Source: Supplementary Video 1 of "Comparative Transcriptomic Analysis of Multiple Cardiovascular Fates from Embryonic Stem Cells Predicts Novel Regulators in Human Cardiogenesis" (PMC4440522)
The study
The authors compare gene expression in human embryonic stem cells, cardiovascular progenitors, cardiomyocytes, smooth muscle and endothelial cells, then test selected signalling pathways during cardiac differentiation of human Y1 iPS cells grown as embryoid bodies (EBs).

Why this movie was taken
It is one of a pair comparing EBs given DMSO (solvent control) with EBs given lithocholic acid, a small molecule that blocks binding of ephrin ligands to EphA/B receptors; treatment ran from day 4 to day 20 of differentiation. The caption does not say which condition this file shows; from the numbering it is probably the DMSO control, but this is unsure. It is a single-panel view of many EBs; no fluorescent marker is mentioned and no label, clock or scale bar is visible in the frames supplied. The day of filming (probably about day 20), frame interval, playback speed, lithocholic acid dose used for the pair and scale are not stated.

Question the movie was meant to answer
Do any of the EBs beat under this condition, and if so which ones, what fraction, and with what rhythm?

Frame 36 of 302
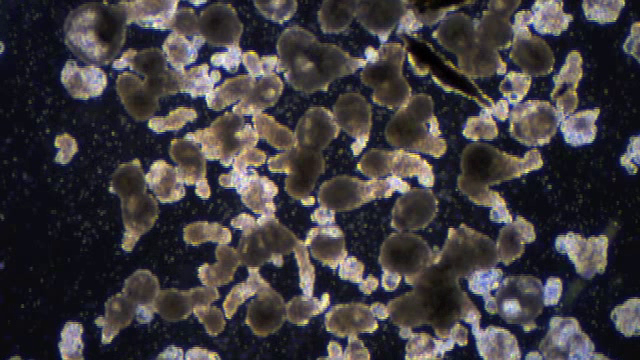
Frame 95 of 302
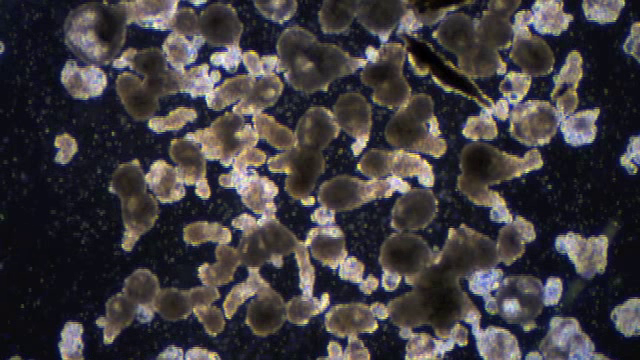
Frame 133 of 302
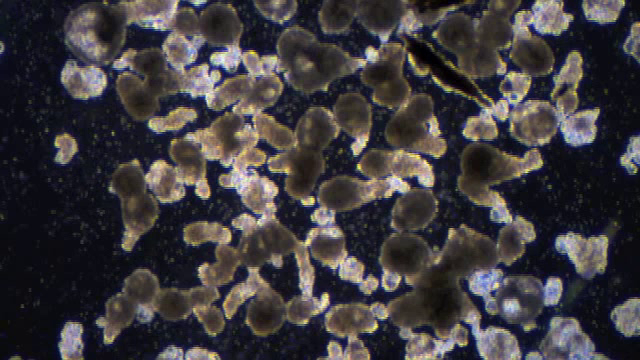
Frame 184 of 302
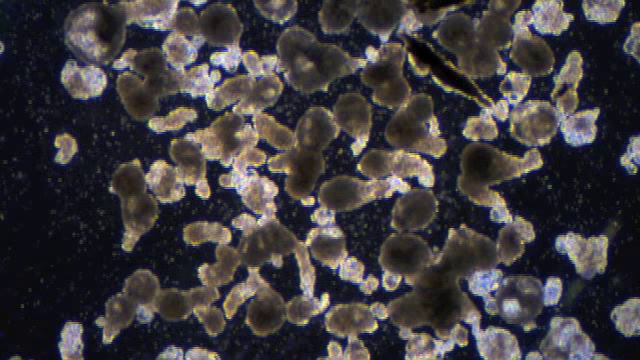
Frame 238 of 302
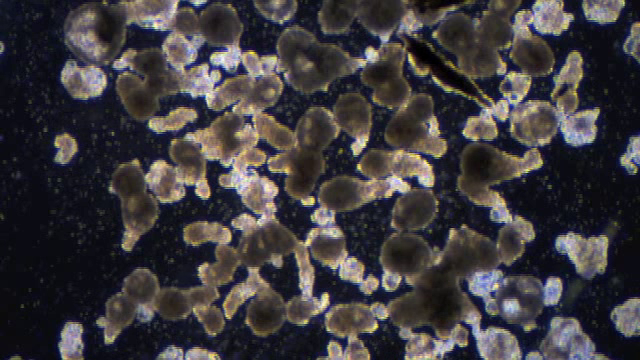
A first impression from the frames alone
The strand's strong pull seems larger when more time has passed since the weak pull. In the kymograph a weak deflection usually precedes a strong one. Read by eye, the strong pull follows by about 8 frames near 36, 177, 245 and 282, and those bands look paler. It follows by about 11-14 frames near 67, 105, 143 and 209, and those bands look darkest. In cardiac muscle, force after a short interval is reduced because calcium release and refilling need time to recover (mechanical restitution). If both pulls come from the same or overlapping muscle, this would be restitution read from passive tissue motion. Two motors pulling on one strand, with a varying overlap, could give the same pattern. The notes treat the double pull only as an unexplained two-step pattern. Darkness is a rough measure of displacement and there are only eight pairs.

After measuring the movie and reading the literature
Strand's main pull shrinks after a recent twitch
In a dish of heart-forming cell clumps, one thin tissue strand is nudged weakly and then pulled strongly in each of eight cycles, and the strong pull moves it up to 2.7 times less when it follows the nudge closely; the cause cannot be settled from the movie.

The cause cannot be settled here: the tests that would decide it (calcium or voltage imaging, pacing, stiffness) are not in the movie. What is secure is a pattern in one strand over eight cycles.

A pale strand hangs from a dark lobed embryoid body. In each cycle it is nudged weakly, then pulled strongly. The first reader judged from kymograph darkness that the strong pull is larger when more time has passed since the nudge. Edge tracking confirms it in eight of eight pairs as a rank trend: depth runs from 0.80 to 2.15 px and rises with interval (rho 0.90, r 0.96). Timing both pulls from signals independent of the displacement keeps it (rho 0.90, exact p 0.0046), as do channels, thresholds and jitter. Interval predicts depth out of sample (R2 0.66); weak depth and previous beat interval do not.

The reader proposed restitution, the recovery of heart-muscle force after a beat, if the same or overlapping muscle makes both pulls. One identical muscle is unlikely. The nudge is mostly a bend toward the foot in seven of eight events, whereas all eight strong pulls also move the top. The shortest delay is 8% of a cycle, when cardiac muscle should still be refractory (established knowledge). Weak-pull size does not depend on time since the last strong pull (rho -0.06).

I favour two motors interfering: the strand, still bent or stiff from the nudge, yields less to the strong pull (about 50%, inferred). The far corner of the lobed body does not move up less in close pairs, while the strand falls to about 37%.

Several results go against that. The lobed body is not constant: in close pairs its mid-part moves 0.74 as far (rho 0.98) and the strand root 0.62. This graded loss could be back-reaction from the strand, or an overlapping patch of muscle that has just fired and contributes less (about 30%). Plain addition of fixed pulls explains only part of the ordering (r 0.76; 0.44 with the left cluster added).

The left cluster has its own rhythm and is silent until about frame 48, so it cannot explain the first pair.

Video 2 has no comparable strand. The paper uses the videos only to say fewer treated bodies beat, and Figure 6 plots no motion. Mechanical restitution (PMC6092493) and mechanical interaction of cardiac spheroids (PMC8313529) are known; the strand relation is a small new case.

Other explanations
1. Shared or local muscle: a patch in the strand root or nearby lobe takes part in both activations and is partly refractory or unrestituted in close pairs (about 30%). For: graded loss from strand (0.38) through root (0.62) to lobe mid-part (0.74, rho 0.98); residual after additive kernels. Against: flow strain along the strand is positive at the strong pull (stretch, crude); far-corner vertical motion is not reduced.
2. Restitution of one and the same muscle making both pulls (about 8%). For: sign and monotonic trend. Against: different shapes in 7 of 8 pairs, onset delay as short as 8% of the cycle, weak-pull size unrelated to time since the last strong pull (rho -0.06).
3. Plain summation of two fixed pulls (about 7%). Same-direction overlap would deepen close pulls; a rebound after the weak pull could help, but the fit is partial.
4. Left cluster's beat sets the depth (about 3%). It has no beat in frames 1-47, yet the first pair obeys the rule; delay from it rho 0.61, p 0.15 (n=7), so a minor contribution is not excluded.
5. Codec, drift or brightness artefact (about 2%). Both edges move together and three channels agree.

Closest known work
Nearest: PMC6092493 (passages opened): mechanical restitution in dogs; force of an extra beat recovers toward a plateau as the coupling interval lengthens. Same: smaller response at short interval. Differs: one heart paced on purpose, force measured; here unpaced pulls with different shapes and passive displacement.
PMC8313529 (passages opened): pairs of human iPS cardiac spheroids without direct contact that interact only mechanically; authors suggest one may be hardened by a stimulus from the other at an inconvenient phase. Differs: compressed between plates; no displacement-versus-delay relation in the passages read.
PMC8178324 (passages opened): joined cardiomyocyte clusters synchronise to a longer interval. Differs: concerns intervals.
Search results only, not opened: PMC13526725, PMC7031392. Searches in checks returned no passive-strand read-out. Left as new: the displacement-versus-delay relation in one strand over eight pairs.

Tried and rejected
Previous lobe interval, weak-pull depth, left-cluster delay and slow trend as predictors of depth. Fixed-kernel addition (partial). Strand length from patch phase correlation: dominated by sideways shift, not used. Lobe divergence: noisy, not relied on. My first reading that the lobed body beats equally every time: withdrawn after a check, since it holds only for the far corner's vertical movement. Frame duplication: present, but does not create the trend.

